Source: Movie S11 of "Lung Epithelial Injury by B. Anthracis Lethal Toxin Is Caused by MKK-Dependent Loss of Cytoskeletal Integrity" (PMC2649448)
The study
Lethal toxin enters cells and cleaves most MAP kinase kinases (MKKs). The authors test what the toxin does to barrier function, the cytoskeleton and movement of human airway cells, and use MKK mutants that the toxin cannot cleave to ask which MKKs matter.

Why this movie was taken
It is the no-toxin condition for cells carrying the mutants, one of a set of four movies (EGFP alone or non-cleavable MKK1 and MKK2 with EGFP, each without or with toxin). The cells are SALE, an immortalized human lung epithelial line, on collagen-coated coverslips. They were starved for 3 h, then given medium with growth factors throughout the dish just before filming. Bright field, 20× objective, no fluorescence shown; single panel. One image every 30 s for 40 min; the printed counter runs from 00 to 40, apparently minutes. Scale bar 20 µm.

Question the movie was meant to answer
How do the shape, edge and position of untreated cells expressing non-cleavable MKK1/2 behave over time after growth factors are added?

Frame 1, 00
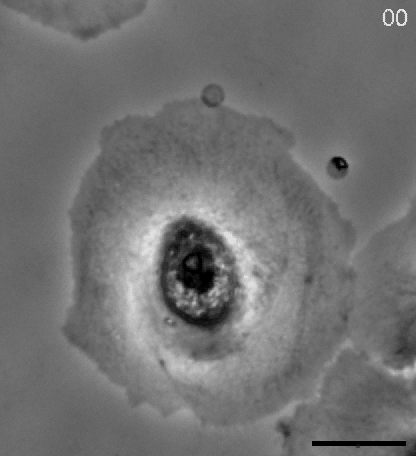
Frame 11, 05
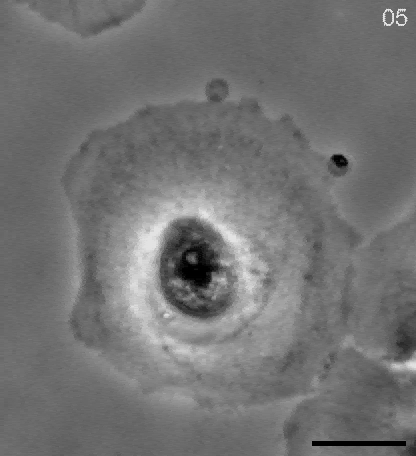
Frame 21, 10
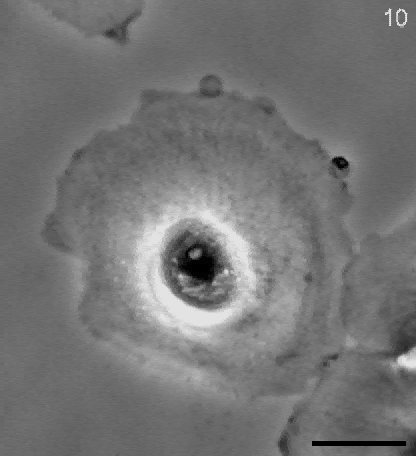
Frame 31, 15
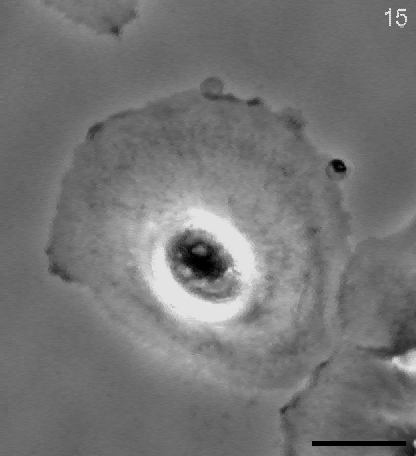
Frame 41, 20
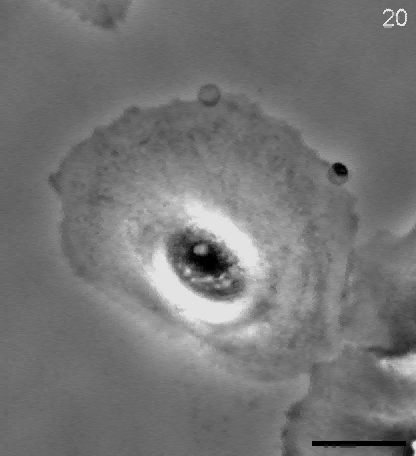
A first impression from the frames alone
The advancing edge appears to roll a capped sphere, giving a natural readout of how the lamellipodium pushes. At the start the sphere lies beyond the cell margin with its dark cap facing outward. The margin reaches it at about 05-07. Around 21-23 the sphere shifts outward by roughly 2 µm and its cap moves to the middle of the sphere. From about 28 the cap lies on the cell-facing side. A reorientation from the outer to the inner side is what a sphere pushed from behind would show if it rolled on the collagen, with the cap passing underneath. Dorsal membrane flow dragging the cap rearward over the top is the other reading. The notes treat the sphere only as attached or pushed. Its rotation could separate pushing from capture by retrograde flow. The sphere is not visibly engulfed or carried back over the sheet.

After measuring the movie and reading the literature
A cell edge may roll a sphere outward
When the thin edge of a human airway cell moves a 4.7-micrometre sphere outward, the sphere turns by roughly a third of a revolution, and in the one large movement seen the turn is close to that of a ball rolling on the dish.

The deciding tests, half-coated beads and z-stacks, cannot be run here, and this is one sphere with one large movement. What follows is narrower than the first reader's claim.

A small body, 4.7 µm across and of unknown nature, lies just beyond the margin of an airway cell, its orientation marked by a dark cap. The reorientation is real. Tracked in all 81 frames, the cap crosses from one limb through the centre to the opposite limb, and its area rises from 147 to 200 px and falls to 153, as foreshortening predicts. Focus drifts, but does not move a mark across a sphere.

Orientation is steady until the edge arrives at about frames 10-12. Two small turns then come and go (16-18, 36-38), and a large turn begins at frame 44-45 as the margin moves out. In that event a rolling sphere should cover 13.6-18.1 px; it covered 11.9-16.3 px depending on reference. Over frames 13-64 turn and travel correlate at 0.83-0.86 in four reference frames, with slopes 0.61-0.88 where slip-free rolling predicts 1, while sideways travel does not correlate. Error in the sphere centre would give at most r 0.51 and slope 0.50 (95%).

Several measurements cut the other way. Of five runs defined by travel alone, turn and travel agree in three; in two small inward runs the sphere hardly turns. Without the large event the correlation survives narrowly (0.75-0.82 against 0.69), but the slopes lie within error and sideways travel correlates as well. Over the whole long run the arc falls short of travel, 21.2 against 30.8 px in the neighbour frame. The path-integrated model fits moderately and prefers a gain below one. There is no fixed landmark.

Rolling with modest slip is therefore the leading account of the large event, at about even odds. Surface flow would spin the sphere in the same sense and cannot be excluded, because bright field does not show whether the cap passes above or below. I do not claim rolling in both directions.

None of five other movies repeats it. In S10 a larger sphere is captured and carried inward with little visible further turning, and another body swings without sheet contact. Nothing ties the event to MKK1/2.

The passages and figures examined in the source paper do not treat particles. Beads carried rearward by lamellipodia and the rotation-versus-travel test are known. What is left as new is one sphere turned outward by a cell margin: mechanically ordinary, useful mainly as an assay idea.

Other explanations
1. SURFACE FLOW SPINS THE SPHERE (30%). Membrane sliding rearward beneath it or upward along its cell-facing side gives the same spin as outward rolling. For: some travel without matching turn, and the reverse. Against: little net turning while it sits at the margin (19-33, 57-64). The first reader's version, cap dragged rearward over the top, is the opposite spin and looks identical in projection; there are no z data.
2. PASSIVE OR FLOW-DRIVEN TURNING OF A TETHERED BODY (15%). For: an S10 body swings without sheet contact. Against: the cap is steady before contact, although a free sphere this size should turn tens of degrees per 30 s thermally (my estimate), so it was already bound.
3. FOCUS OR FITTING ARTEFACT (under 5% for the large turn; larger for small ones). Focus drifts, but does not carry the cap from limb to limb. Centre error alone can mimic the slopes of the small turns.
4. CONTENTS MOVING INSIDE A VESICLE (under 5%).

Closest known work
Nearest: PMC5299216 (opened, keyword passages): a bead held to the fibroblast lamellipodial edge is carried rearward by actin flow. Same: micrometre particle at a lamellipodial edge. Differs: inward transport; no passage on rotation was returned. Left as new: one sphere moved outward while turning.
PMC5349612 (opened, keyword passages): compares rotation with translation of HL-60 cells rolling on selectin to separate traction from detachment. Same test; differs: driven by shear flow.
PMC11596049 (opened, keyword passages): macrophage uptake of coupled coated and uncoated beads. Differs: uptake.
PMC9101053 (abstract only): Janus particles engulfed by vesicles. Differs: no cell edge.
8 searches found no report of a lamellipodium rolling a marked particle; this covers open literature only.

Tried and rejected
Second sphere as reference: its ring fit lost lock early (y 114 to 93.5, frames 1-6), so that frame and the three-way median are not used. Outer-arc fits jumped to the cap boundary after about frame 48. Claiming rolling in both directions: dropped, because slopes without the main event lie inside the error null. Axis chosen from the cap path: repeated with the travel axis, giving similar r 0.79-0.84 and slopes 0.65-0.89. Sign of spin from the cap image: not possible without z. Passage through the other hemisphere: predicts 33 px of arc, twice the travel, disfavoured only if rolling is assumed. The cap-area correlation (r = 0.72) includes the main event and was not repeated without it.

